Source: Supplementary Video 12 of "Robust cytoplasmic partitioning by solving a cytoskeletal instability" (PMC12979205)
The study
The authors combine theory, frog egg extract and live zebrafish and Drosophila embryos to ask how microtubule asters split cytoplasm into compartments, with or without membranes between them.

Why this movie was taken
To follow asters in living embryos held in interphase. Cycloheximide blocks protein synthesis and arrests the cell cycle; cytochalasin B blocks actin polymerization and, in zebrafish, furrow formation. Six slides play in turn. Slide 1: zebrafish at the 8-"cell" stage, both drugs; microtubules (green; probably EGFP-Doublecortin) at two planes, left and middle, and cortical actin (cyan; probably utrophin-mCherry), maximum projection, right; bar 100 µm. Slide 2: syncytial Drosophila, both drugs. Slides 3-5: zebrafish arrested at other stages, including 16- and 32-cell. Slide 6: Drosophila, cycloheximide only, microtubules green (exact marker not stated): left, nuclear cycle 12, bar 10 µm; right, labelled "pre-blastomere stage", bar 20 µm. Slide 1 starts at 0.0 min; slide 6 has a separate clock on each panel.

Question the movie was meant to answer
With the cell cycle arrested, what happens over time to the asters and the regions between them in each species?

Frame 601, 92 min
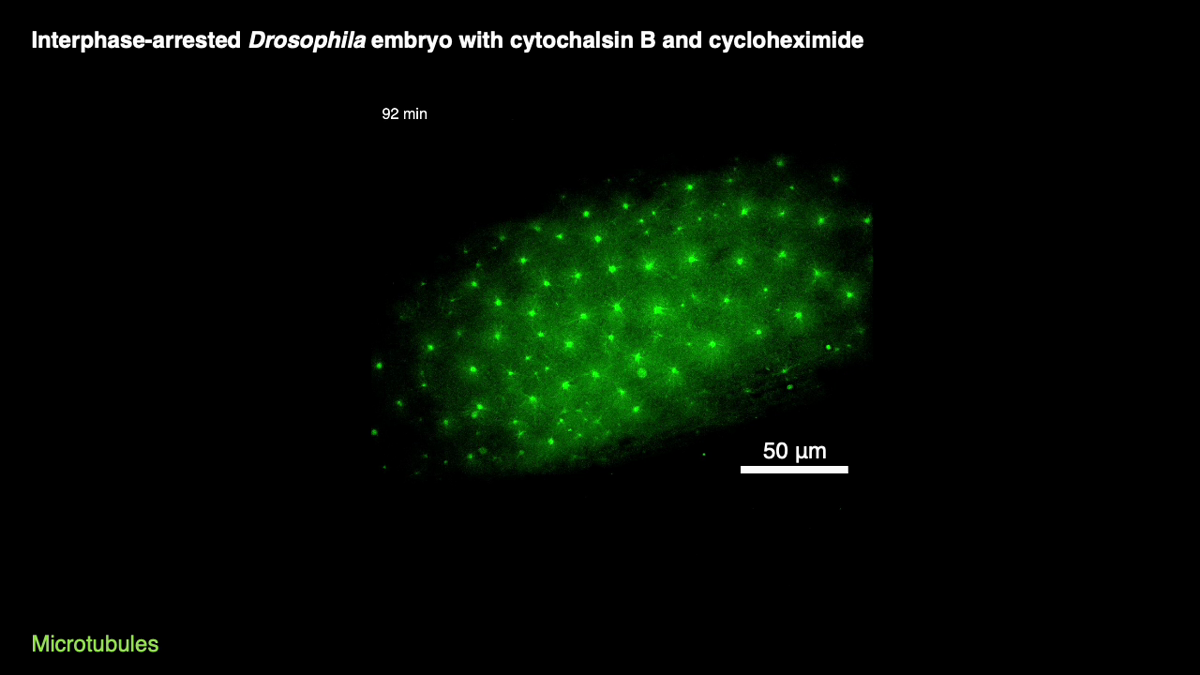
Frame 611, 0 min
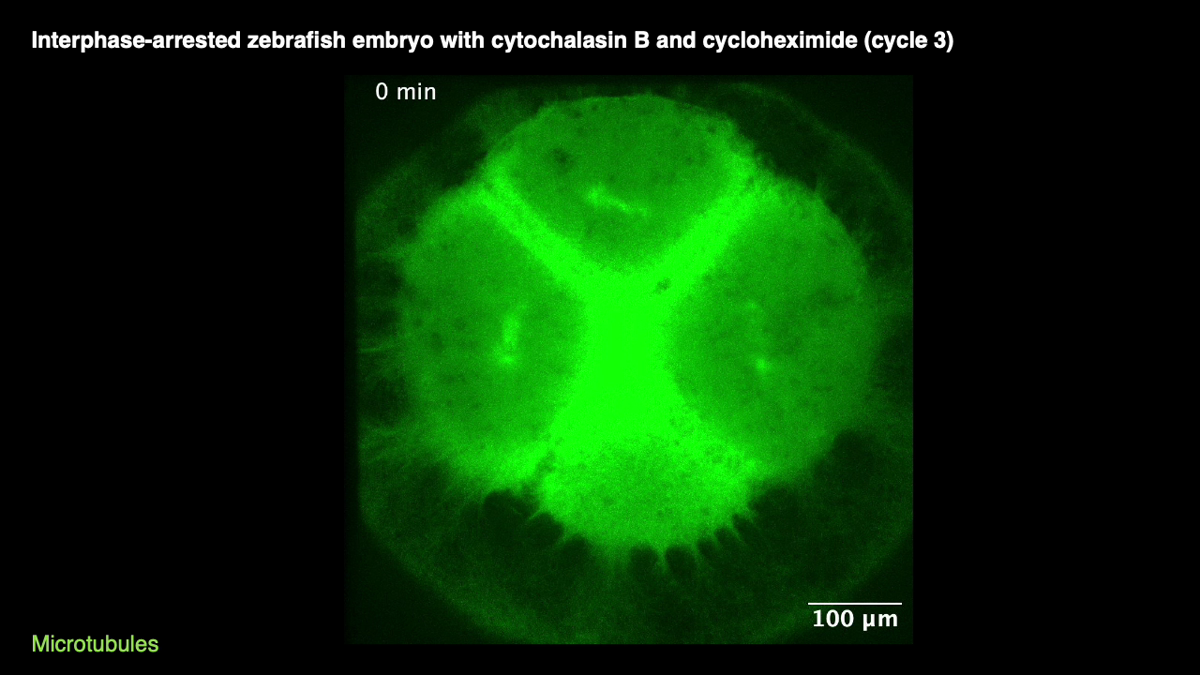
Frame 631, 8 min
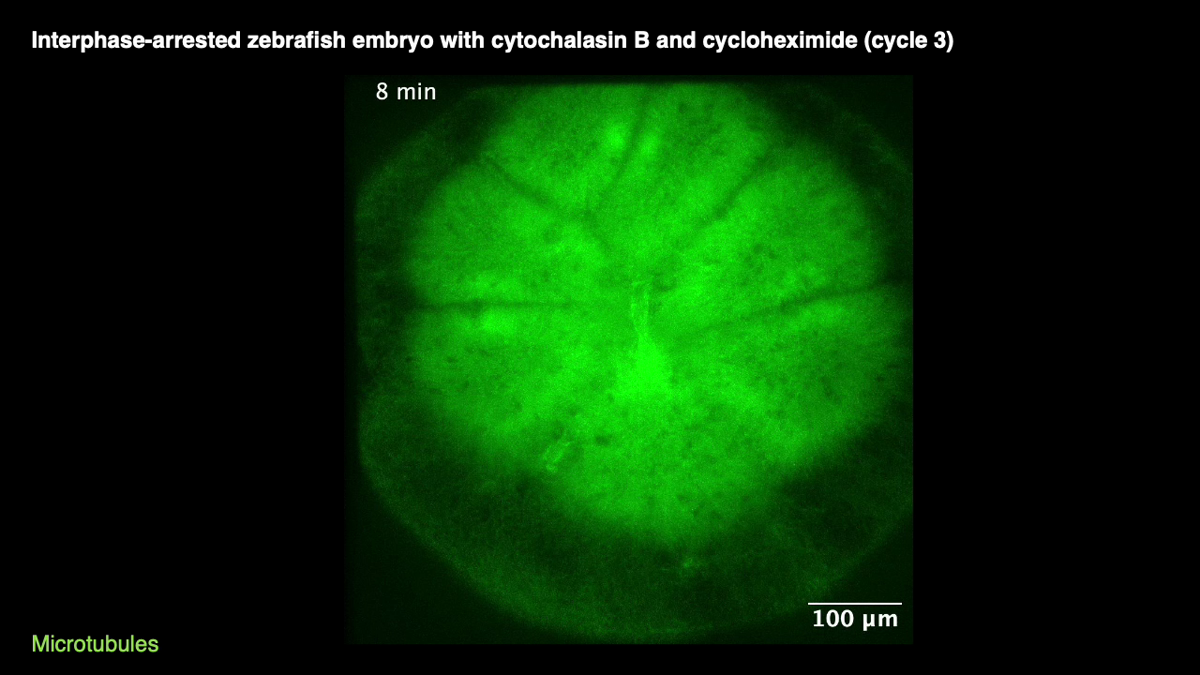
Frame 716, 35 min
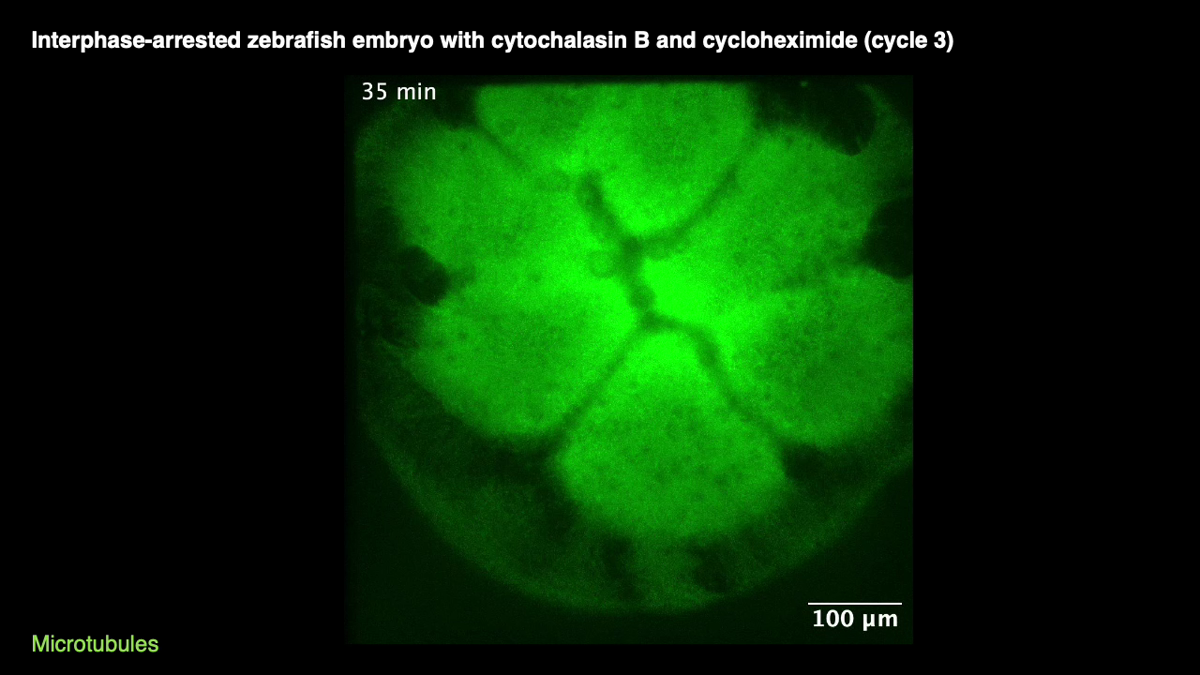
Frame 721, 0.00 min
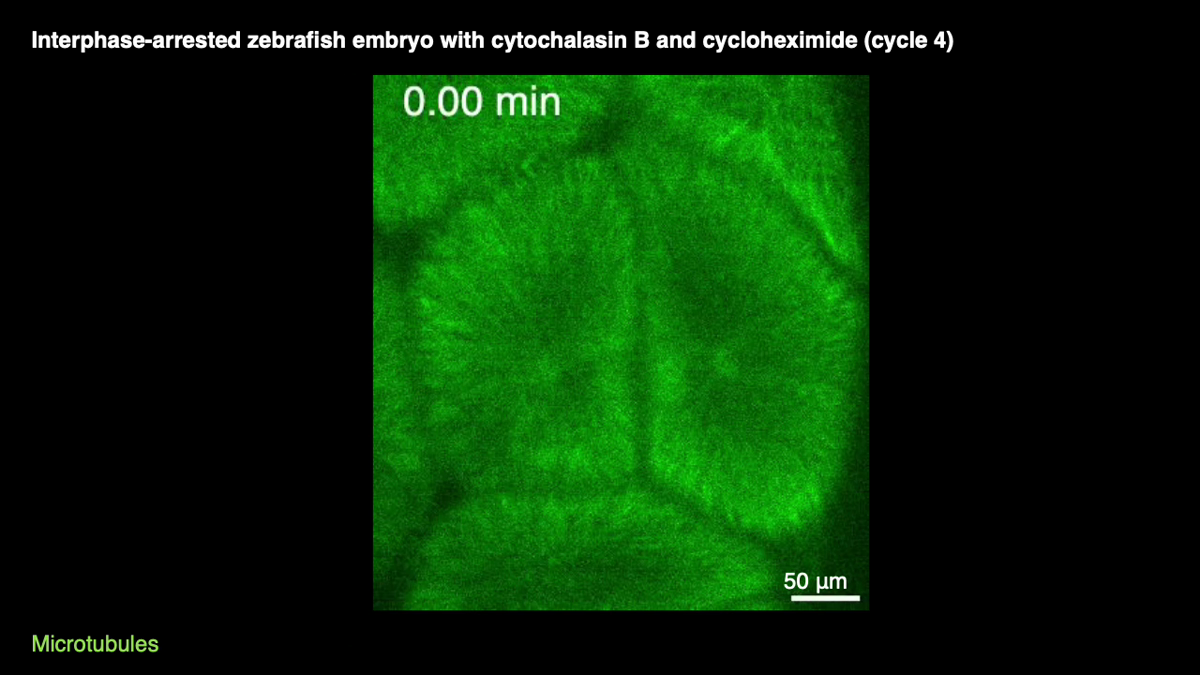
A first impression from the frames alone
The failing border inverts from a microtubule-poor band to a microtubule-dense ridge before the two asters become one. At 0 min the shared border is darker than its flanks. By 2.25-4.5 min it is filled, and it is then brighter than its surroundings. At 11.25 min a bright line runs between the two nuclei and continues along the old border, and by about 18-20 min it is gone. One aster simply overrunning another should fill the band to the level of its flanks, not above it. Known work says antiparallel overlaps are normally pruned at such borders. The ridge may mean that pruning stops and overlapping microtubules are bundled or stabilized instead, so invasion would pass through a two-sided overlap stage with no clear winner. Nuclear envelopes pressing microtubules together could explain the short line between the nuclei, but not its continuation above them.

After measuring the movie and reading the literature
Failing aster border closes into one ridge
In one drug-arrested fish embryo, the dark gap between two fusing microtubule asters closes and the bright rims beside it become one bright band that fades over about ten minutes; along most of the border this needs no extra build-up of microtubules, and the paper already shows this fusion.

In one zebrafish embryo held in interphase, two neighbouring asters lose the border between them and fuse. The first reader saw the dark border turn brighter than its surroundings before vanishing. That is real: at 0 min a seam of 109-124 units lies between rims of 125-169; by 4.5-6.75 min one peak stands 43-47 units above nearby cytoplasm in the upper half, fading to nothing there by 18 min. Frame repeats, panel shifts and display drift do not cause it.

The proposed cause, bundled or stabilised overlap, could not be tested: there is no polarity, crosslinker or z-stack data. Some measurements favour it. At both ends of the border (2 of 7 bands) the peak is about 20 units above the earlier left rim, in one of these it exceeds even the sum of both rims, and signal across the border grows in 2 of 9 bands, both at the top. 

Most measurements do not need it. Each aster is sparse in the middle and already dense at the rim, so when the seam closes two rims become one maximum between two sparse centres. In 5 of 7 bands the peak is no higher than the earlier left rim within 2 SE, in 6 of 7 it is below the sum of both rims, and in 7 of 9 the signal across the border falls, partly because sparse centres move in. The ends lie at junctions with other borders, where single rims are also bright.

The seam closes differently along its length. In the upper half the denser left rim travels about 25 µm through the old seam in 9 min, as one-sided invasion would; lower down both rims close in. So "no clear winner" is not established. The line between the nuclei at 11.25 min is about as bright as a single perinuclear rim and is probably two rims pressed together. A faint line above them, and at 13.5 min also below, is unexplained.

Both other borders that I measured behave alike without exceeding their earlier rims clearly: the oil-droplet embryo of Video 13, where a dip of 139 fills to a plateau near 200, and the 32-cell slide, where one rim slides across the trough. Others were not measured.

Focus change remains open as a contributor: texture contrast rises and one neighbouring border weakens; the other could not be traced.

The source paper prints what appears to be this embryo in Extended Data Fig. 10a, plots trough-to-maximum profiles for other arrested embryos in 10g-h, and describes invasion and dynein-driven nuclear relocation. It does not, in what I read, name a ridge stage. I judge this a true but ordinary feature of a fusion already shown.

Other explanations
1. Antiparallel overlaps bundled or stabilised (the reader's reading), about 12%. For: excess at both ends (2 of 7 bands), sum exceeded in 1 of 7, net gain in 2 of 9, and a faint thin line above the nuclei. Against: 5 of 7 bands show no excess beyond 2 SE, 7 of 9 show no net gain, the band is broad and gone by 18 min in the upper half. Untested: no polarity or crosslinker marker.
2. Focus or thickness as main cause, about 10%; a contribution is likely. For: single plane, nuclei come into view, texture contrast rises 0.036 to 0.056, and the border under the right aster weakens 122 to 136 by 9 min. Against: outer edges vary by only 5-17 units over 0-11.25 min with no common rise, while the lower seam rises about 40. The border under the left aster is not a usable control: my trace of it jumps from y=365 to 404 between 6.75 and 9 min.
3. The line between the nuclei is two perinuclear rims pressed together: about 65%. It peaks at 132; single rims read 129 (13.5 min) and 123 (15.75 min). This does not explain the faint continuation.
4. Mitotic furrow-type band as in cycling embryos: under 3%; the asters stay large and interphase-like.

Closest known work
PMC12979205 (source; passages and figures opened): apparently the same embryo and the same fusion; trough-to-maximum profiles are plotted for other embryos. What it leaves is only the naming and measuring of a brief ridge in this embryo. PMC5207775 (opened in passages): large asters keep microtubule density up at their periphery, consistent with dense rims; passages read do not treat fusion of asters. PMC6200392 and PMC6616649 (abstract openings only): PRC1 and Kif4A make antiparallel overlaps in vitro; no merging asters. PMC2686166 (abstract opening only): Aurora B and zebrafish furrows. The frog-extract boundary papers cited by the authors were not found by search.

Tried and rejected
Frame repeats, panel jumps, brightness drift and saturation do not make the ridge. Full additive overlap fails in 6 of 7 bands. Net accumulation is absent in 7 of 9. The neighbouring lower borders were tried as in-frame focus controls: one weakens and the other could not be traced reliably, so this control does not exclude focus change. In Video 13, the outermost row band (125-145) gives no clear ridge because the embryo edge moves through it; the 145-165 band was used. High-resolution extract invasion (Video 8) shows no evident bright interface line by eye; not measured.

